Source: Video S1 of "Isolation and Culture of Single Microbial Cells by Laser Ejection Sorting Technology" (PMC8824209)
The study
The authors build a laser-induced forward transfer (LIFT) system to move single chosen microbial cells from a chip to a receiver, and test whether the cells can then be cultured. The chip is glass coated with 25 nm aluminium, about 3 µm of agar medium and a thin liquid layer holding the cells. A 532 nm, 5 ns laser pulse (500 nJ for yeast) is focused on the aluminium.

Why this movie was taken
It is a fast movie looking at the transfer of a yeast cell (Saccharomyces cerevisiae) between chip and receiver, here a cover glass. The image is greyscale, in side view, with no fluorescent marker. Printed labels mark the glass (top), the aluminium film ("Al") below it, and the receiver (lower part). A red circle is drawn at the aluminium level; the text does not say what it marks, probably the targeted spot. Other overlaid text is annotation. Frame rate, scale and gap width are not stated for this movie.

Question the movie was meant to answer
How does the cell move after the laser pulse, and where does it end up?

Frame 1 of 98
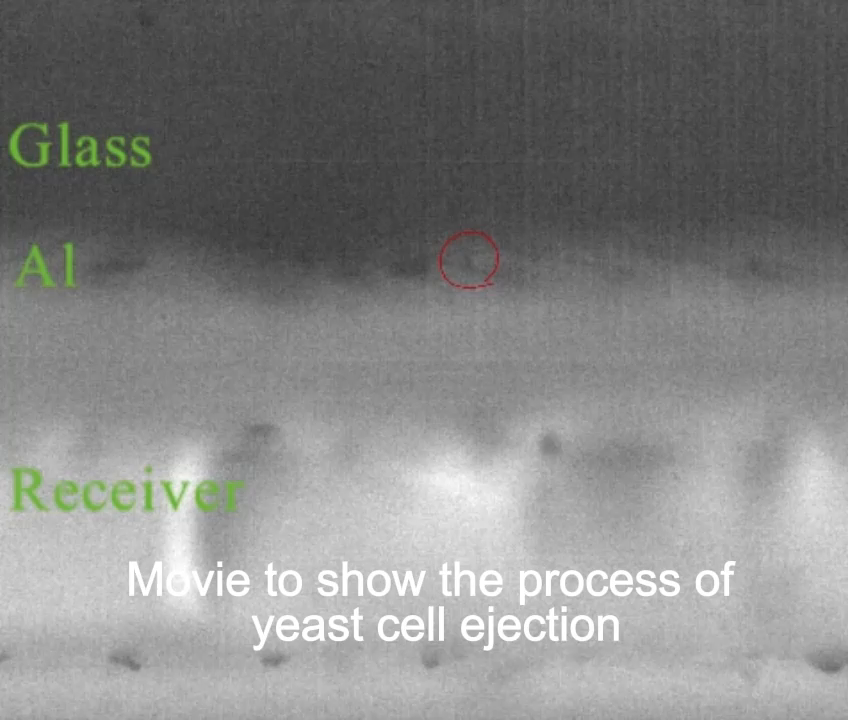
Yeast cells sit here as passengers on a layered launch pad, held in a thin liquid film over about 3 µm of agar medium, which separates them from the aluminium on the glass. Budding yeast cannot swim, so a cell held by capillary forces and surface contact should stay put until something pushes it. In this kind of transfer, the nanosecond pulse is absorbed by the metal, and the vapour or plasma that forms probably expands as a pocket that bulges the agar and throws the cell off with some liquid. The agar probably shields the cell from heat and metal debris, while the stiff glucan–mannan wall should help it withstand the acceleration. The movie asks what path the cell takes across the gap and whether it stays where it lands.

The system appears to be at rest, with no jet, bulge or detached droplet beneath the aluminium. Several dark patches lie along that layer and could be cells, clumps or uneven film; the circled site holds only a faint smudge, so a cell there cannot be confirmed. A compact, rounded dark body near the upper part of the receiver is roughly what a cell or droplet might look like, but one frame cannot tell whether it is in flight, already landed or simply debris.

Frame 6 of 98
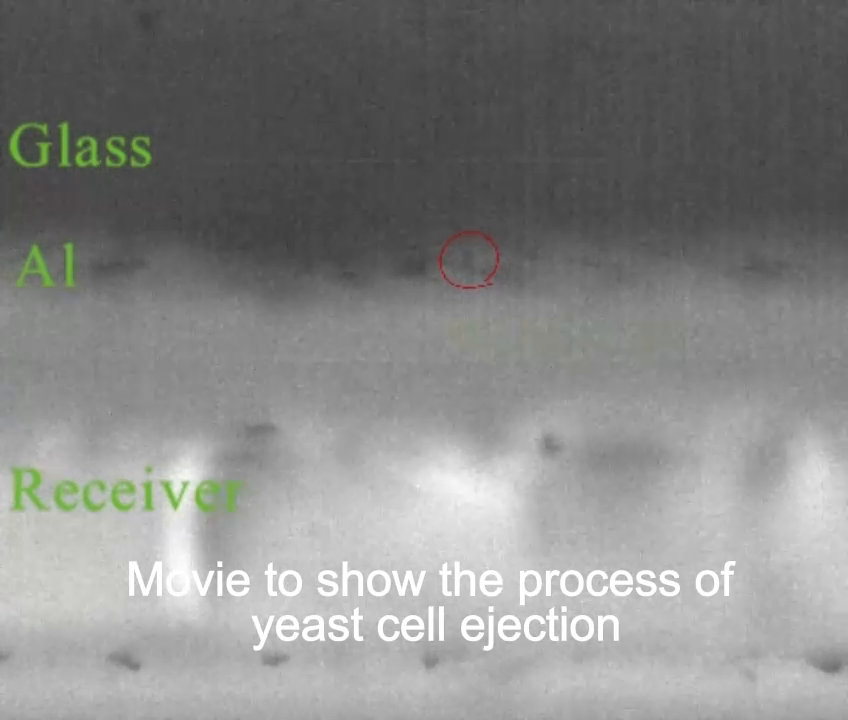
The yeast are still passengers at rest, and no transfer has begun. Nothing bulges or leaves the layer under the aluminium, and the circled site keeps its faint smudge, so there is no sign that a pulse has yet made a pocket in the agar. That fits cells held by the thin liquid film and unable to move themselves, although the title stretch could be a held still, in which case the lack of motion says little about how firmly they are held.

The compact dark body at the upper receiver also keeps its place and shape. A cell or droplet crossing the gap should shift unless the frames are far faster than its flight or the picture is frozen, so it is more likely something already there, such as an earlier-landed cell or debris, than the cell being launched. It gives a fixed reference for judging any later arrival.

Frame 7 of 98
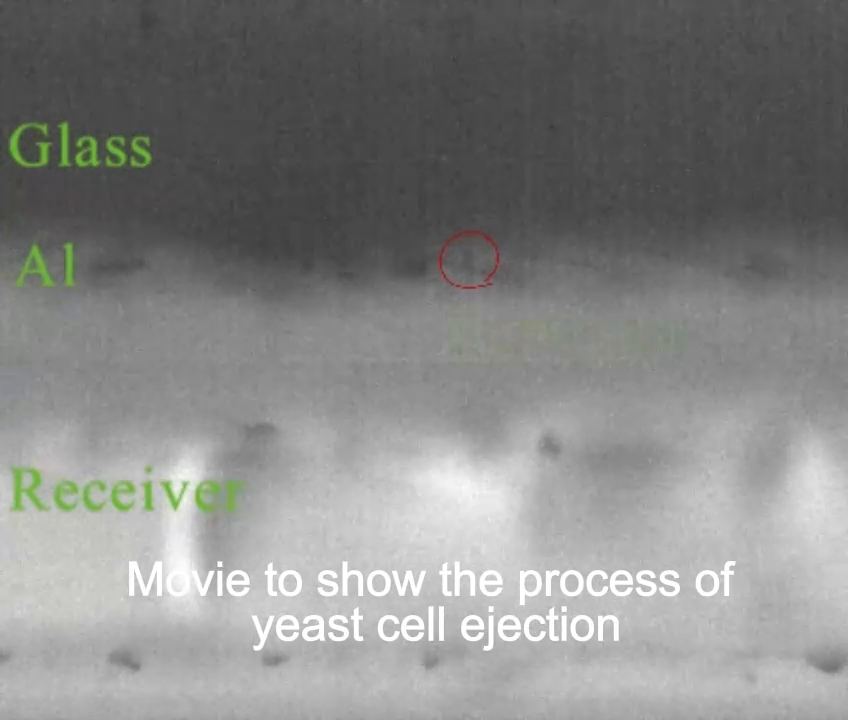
The yeast have still not been launched: the liquid film and agar under the aluminium keep their outline, the faint dark spot inside the circled site is still there, and no bulge, jet or free droplet enters the gap. The faint mark just below the circled site looks like a text overlay beginning to form, so it should not be read as vapour or liquid leaving the chip. Small softening of the dark patches along the film and of the body at the upper receiver is no more than image flicker, and none of them changes place.

The cells therefore probably remain held by the liquid film, with no visible sign of a pulse. Because laser-driven ejection in similar systems is usually over within microseconds to milliseconds, this stillness most likely means the pulse has not come yet or the image is held, rather than that a slow transfer is under way.

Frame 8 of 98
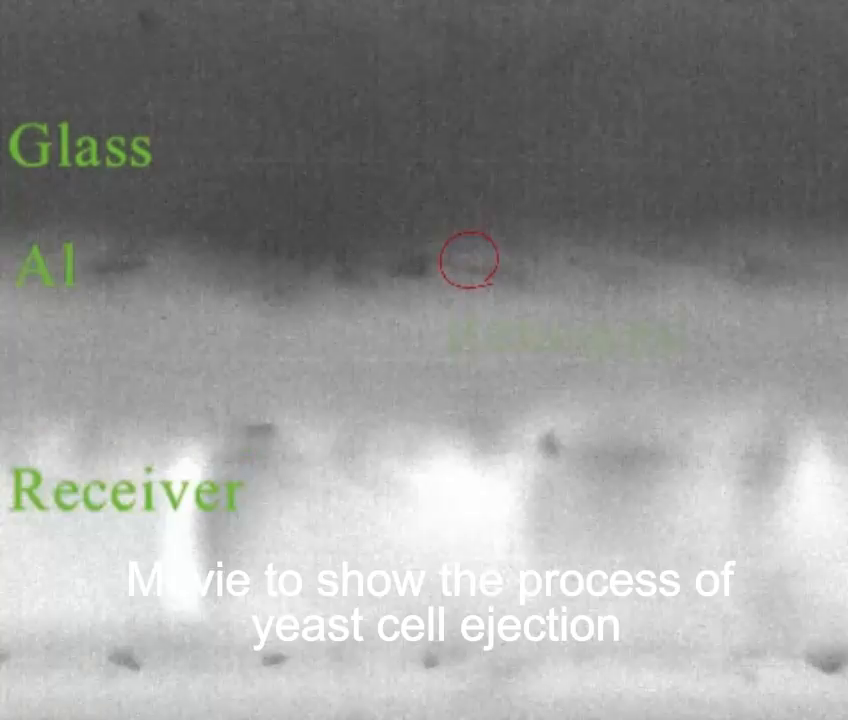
A yeast cell has probably just been thrown off the chip. The small dark spot that sat inside the circled site is gone, and that place is now as bright as the film around it, while the neighbouring dark patches along the film keep both place and contrast. So local a loss fits a pulse that pushed off one target and left its neighbours, although the spot cannot be proved to have been a cell.

No jet or body is visible in the gap. A cell moving fast enough to travel many times its own width during one exposure would be smeared too thinly to see, or it could already lie against the bright receiver; the older body there has not moved. The whole scene brightens at the same moment, by roughly a tenth to a seventh. It does so everywhere rather than around the target, so it may be stray light from the pulse, a lamp or exposure change, or a video edit, and it is not by itself evidence of a plasma flash. If the cell is away, it should next appear in the gap or on the receiver.

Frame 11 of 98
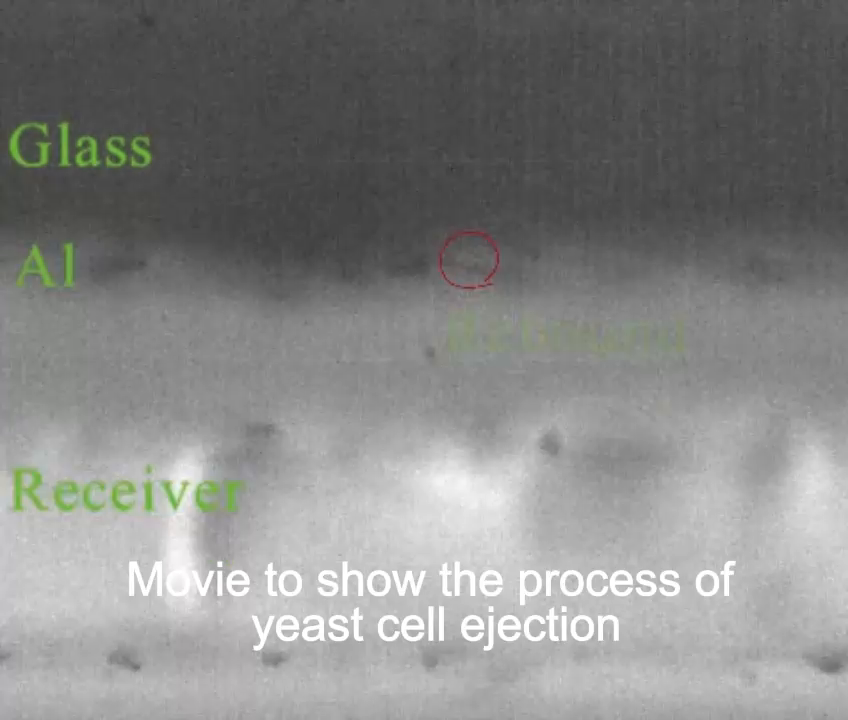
A yeast cell, or a droplet carrying one, is now free of the chip and climbing back toward it. At frame 10 it shows as a faint streak above the receiver, stretched along its direction of travel. One frame later it is a compact dark body mid-gap, about five body widths higher and to one side of the circled site. Since the dark spot there vanished only two distinct images before the streak, this is probably the same cell. It would have crossed the gap and bounced off the receiver between frames, with neither flight nor impact seen. Followed backward, the slanting path meets the receiver within a few body widths of the point beneath the target, which supports a bounce. A cell knocked up from the receiver cannot be excluded.

The partly legible overlay seems to read "Rebound", which agrees. A stiff-walled cell with little liquid could bounce off bare cover glass, or be helped upward by air stirred by the ejection; drag should quickly slow so small a body. The broad brightening has ended, and the circled site remains empty. The older body at the receiver stays put.

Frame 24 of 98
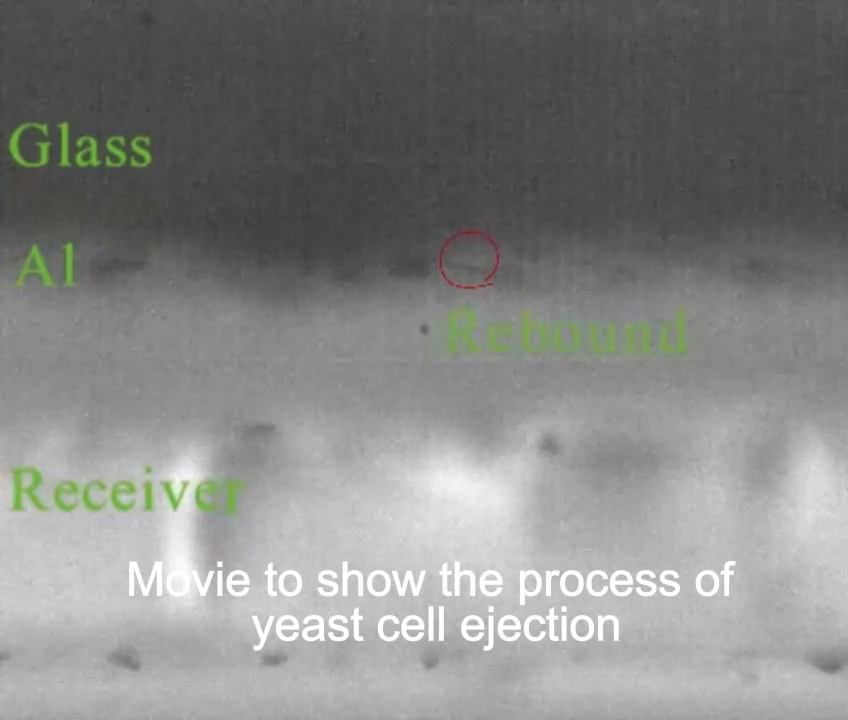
The ejected yeast cell, or a small droplet carrying it, is stopped by the air as it climbs toward the chip. It rises about three body widths with slight sideways drift, nearly all of it by frame 14. Each step covers only about 0.35 to 0.4 of the one before, sideways as well as upward. It then stays almost level beside the now legible "Rebound", roughly two-thirds of the way from receiver to aluminium. The upward motion and the authors' label strengthen the idea of a bounce, though the impact itself was not seen.

That constant-ratio slowing is what viscous drag does to a tiny body; gravity acting alone would take off a fixed amount of speed per step and would not stop the sideways motion. A water-like sphere of about 5 µm loses most of its momentum in about 0.08 ms, so if this is a yeast-sized body, neighbouring frames are probably only about a tenth of a millisecond apart. Gravity should then pull it down at only about 1 mm/s, a small fraction of its width per frame. The older body at the receiver has not moved, so the launched cell has not yet settled.

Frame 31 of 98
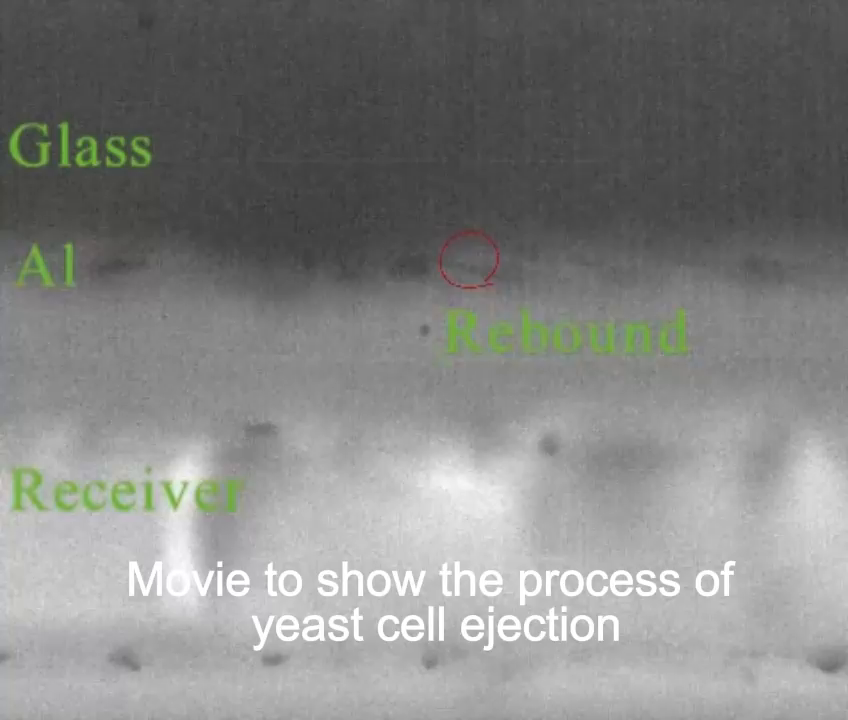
The ejected yeast cell, or the droplet carrying it, has turned over: its climb is finished and it has begun a very slow descent. Over these frames the body beside "Rebound" drops by roughly a tenth of its own width, too little to see between neighbours but consistent when frames are averaged, while the older body at the receiver and the film above stay fixed.

This is what should follow once air drag has used up the rebound: gravity takes over, and the cell sinks at the low speed at which drag balances its small weight. The motion relative to a fixed background also shows that the picture is not simply held for the label. Weak air flow could add to or reduce the sinking, but nothing here shows one. No second droplet leaves the film, and the cell's final resting place remains open.

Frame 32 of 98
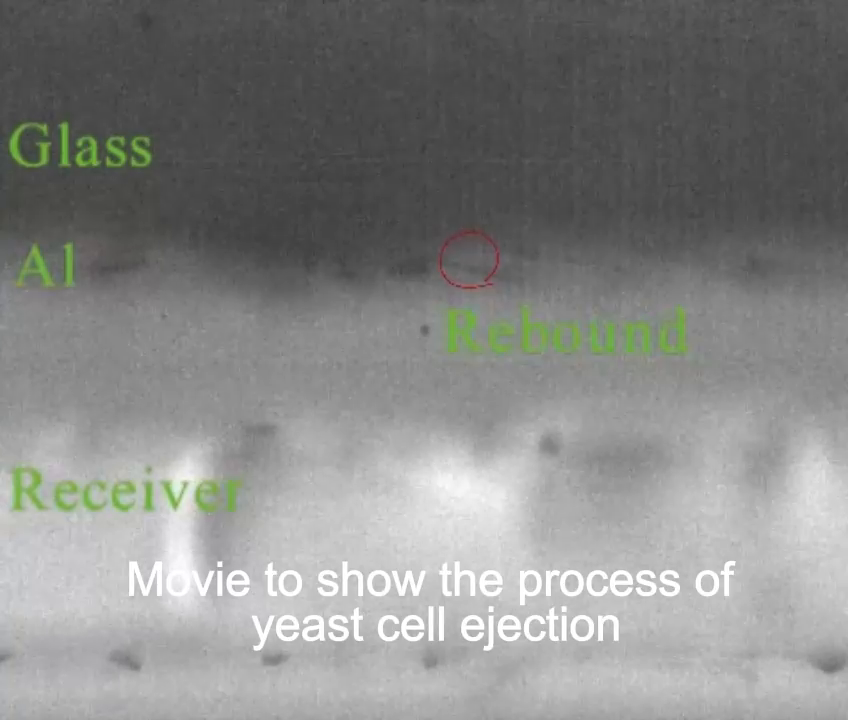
The ejected yeast cell, or the droplet carrying it, shows no resolvable movement over this single step. That is expected: the slow descent under way since the top of the bounce amounts to only about a hundredth of a body width per frame, which one step cannot show. The stillness therefore says only that no sudden push, fall or sideways gust has reached the cell.

Nothing new clearly leaves the chip: the film at and around the circled site shows no bulge or jet. A very faint speck in the gap, well to one side of the target, is close to the grain level and would have to persist or move before it could count as a second droplet. The older body at the receiver softens slightly along with the background shading but stays in place, so the launched cell has still not landed.

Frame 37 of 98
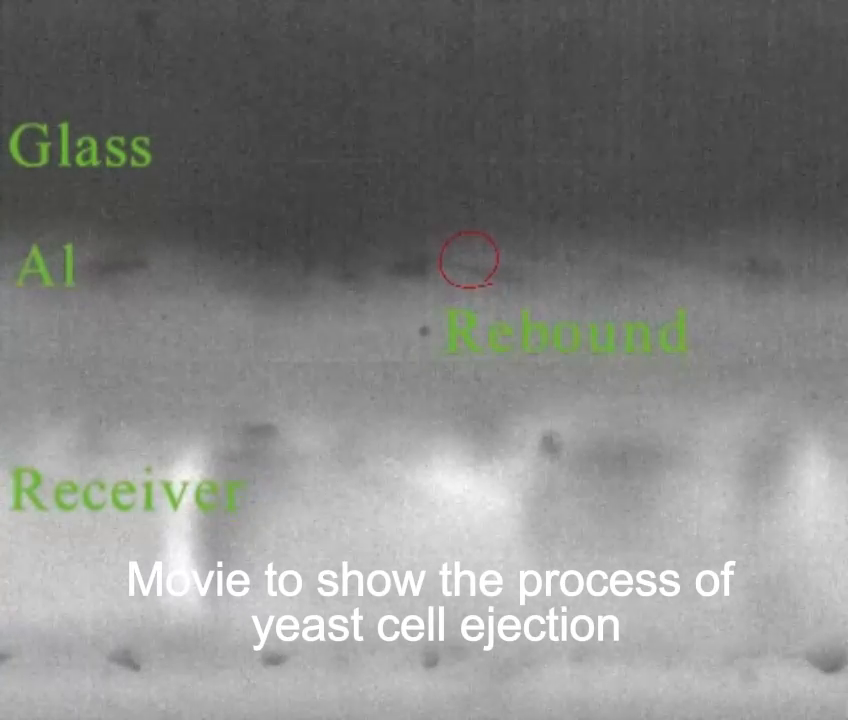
The ejected yeast cell, or its droplet, is still sinking slowly toward the receiver. The body beside "Rebound" looks suspended, but it is now about a fifth of its own width below the top of its bounce, with no clear sideways drift. If it is about 5 µm wide and falls at roughly 1 mm/s, it would take about 5 ms to drop its own width. Such a small fall over these frames therefore means they span only about a millisecond, at around ten thousand frames per second. That agrees with the frame interval suggested by how quickly drag stopped the climb.

The film at the circled site releases nothing more, and the faint speck I noted off to one side does not clearly persist, so it was probably grain. The older body at the receiver stays put, with only the soft shading around it shifting, and the launched cell has still not landed.

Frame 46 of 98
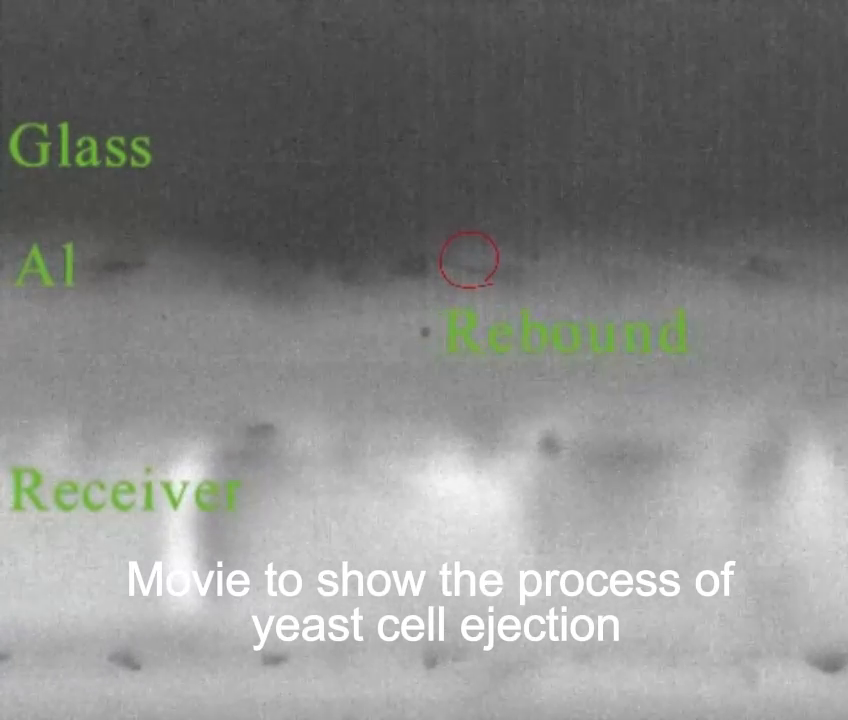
The ejected yeast cell, or the droplet carrying it, keeps falling gently and without visible acceleration. The body beside "Rebound" is now about a third of its width below the top of the bounce, losing height at about the same rate as before. A steady rate means drag already balances weight, as expected for so small a body, which reaches its settling speed within a frame or two.

The body also shows no clear shrinkage. A bare water droplet about 5 µm wide would probably need some tens of milliseconds to dry in ordinary room air, whereas only a few milliseconds have probably passed, so steady size cannot separate a droplet from a walled cell carrying little liquid. Nothing more leaves the chip, and the older body at the receiver stays in place, so the launched cell's landing is still unseen.

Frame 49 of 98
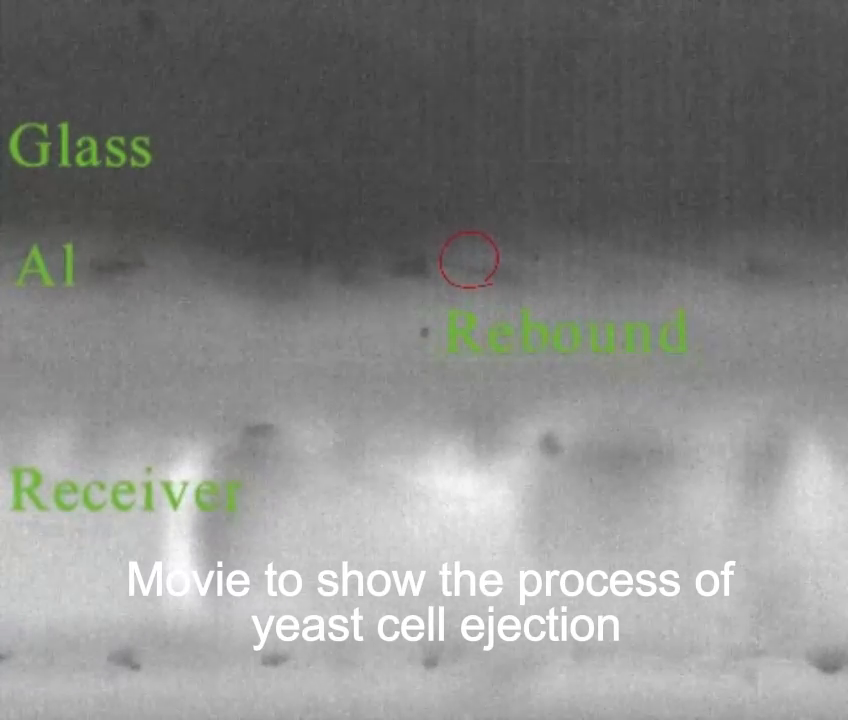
The ejected yeast cell, or its droplet, moves too little over these three frame steps to tell from flicker, which fits its slow settling: at the rate seen so far it should drop only a few hundredths of its width. Its slight softening is no more than flicker, so it shows no drying and no sudden change of speed. The film at the circled site releases nothing more, and the older body at the receiver stays in place while only the shading around it varies.

The bounce's speed has gone into the air, and the cell cannot steer or propel itself, so where it lands now depends on gravity, air flow and perhaps any charge it picked up. It is still between chip and receiver, so this first contact, if the bounce reading is right, did not capture it.

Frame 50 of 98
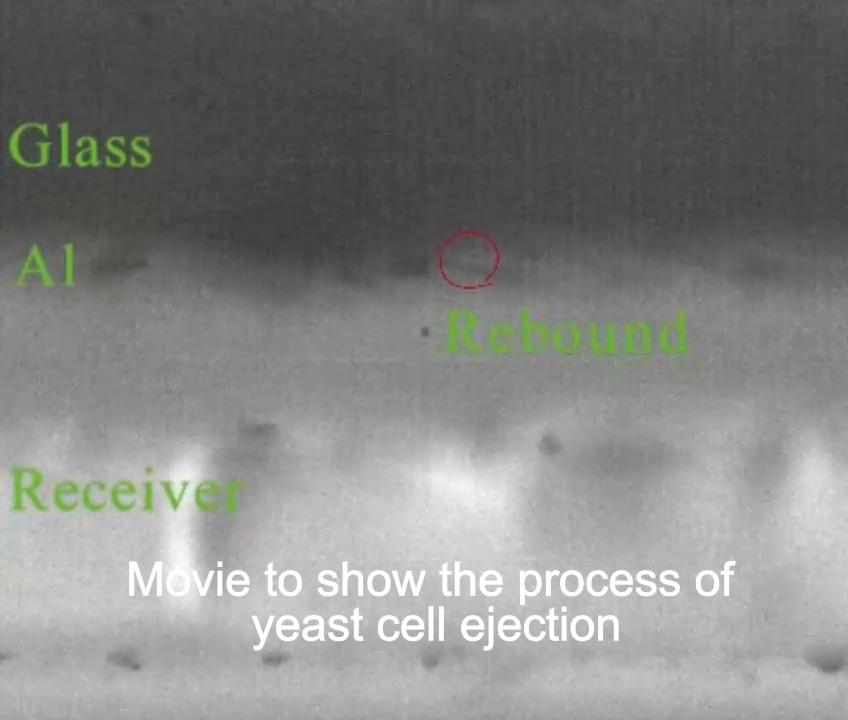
The ejected yeast cell, or its droplet, shows no resolvable movement over this single step, as expected if it is settling at only about a hundredth of its width per frame. The body beside "Rebound" looks slightly crisper, but the older body at the receiver and the background grain change texture at the same moment. This is therefore probably video coding rather than the cell drying, rotating or changing shape. Nothing more leaves the film at the circled site, and no landing is seen.

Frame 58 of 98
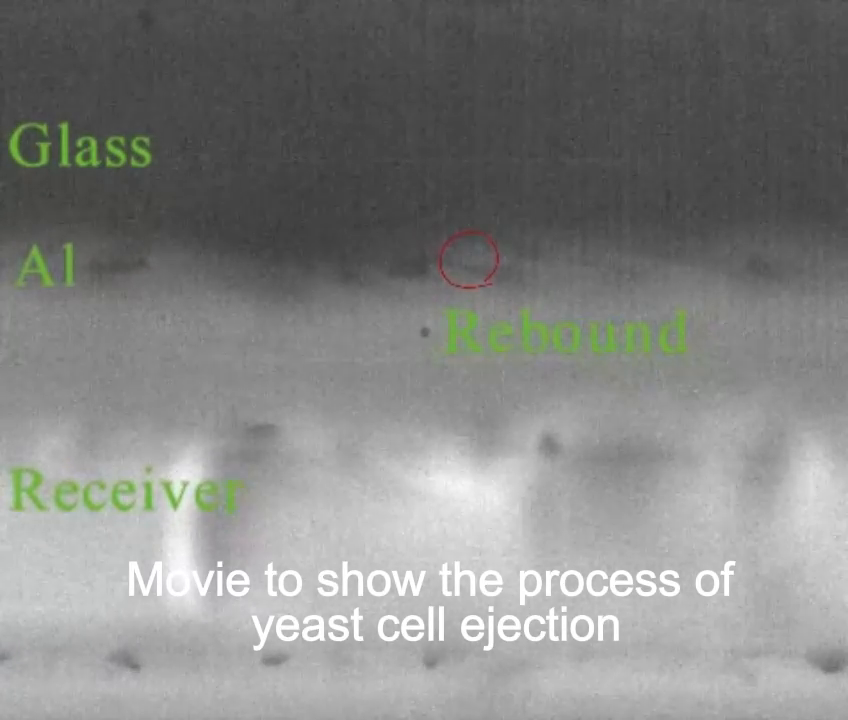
The ejected yeast cell, or its droplet, continues to settle, and the body beside "Rebound" is now a little under half its own width below the top of its bounce. The descent remains slow and even, with almost no sideways drift. It looks a little rounder at some moments, but this is no larger than the flicker and gives no sign of drying or tumbling.

The straight, steady fall argues against strong air currents left by the ejection: a decaying updraft would probably make the cell speed up as it died, and a swirl would carry it sideways. Still air with drag balancing weight is the simpler explanation.

The film at the circled site releases nothing more, and the older body at the receiver stays in place while the soft shading beside it varies. The launched cell's landing is still unseen.

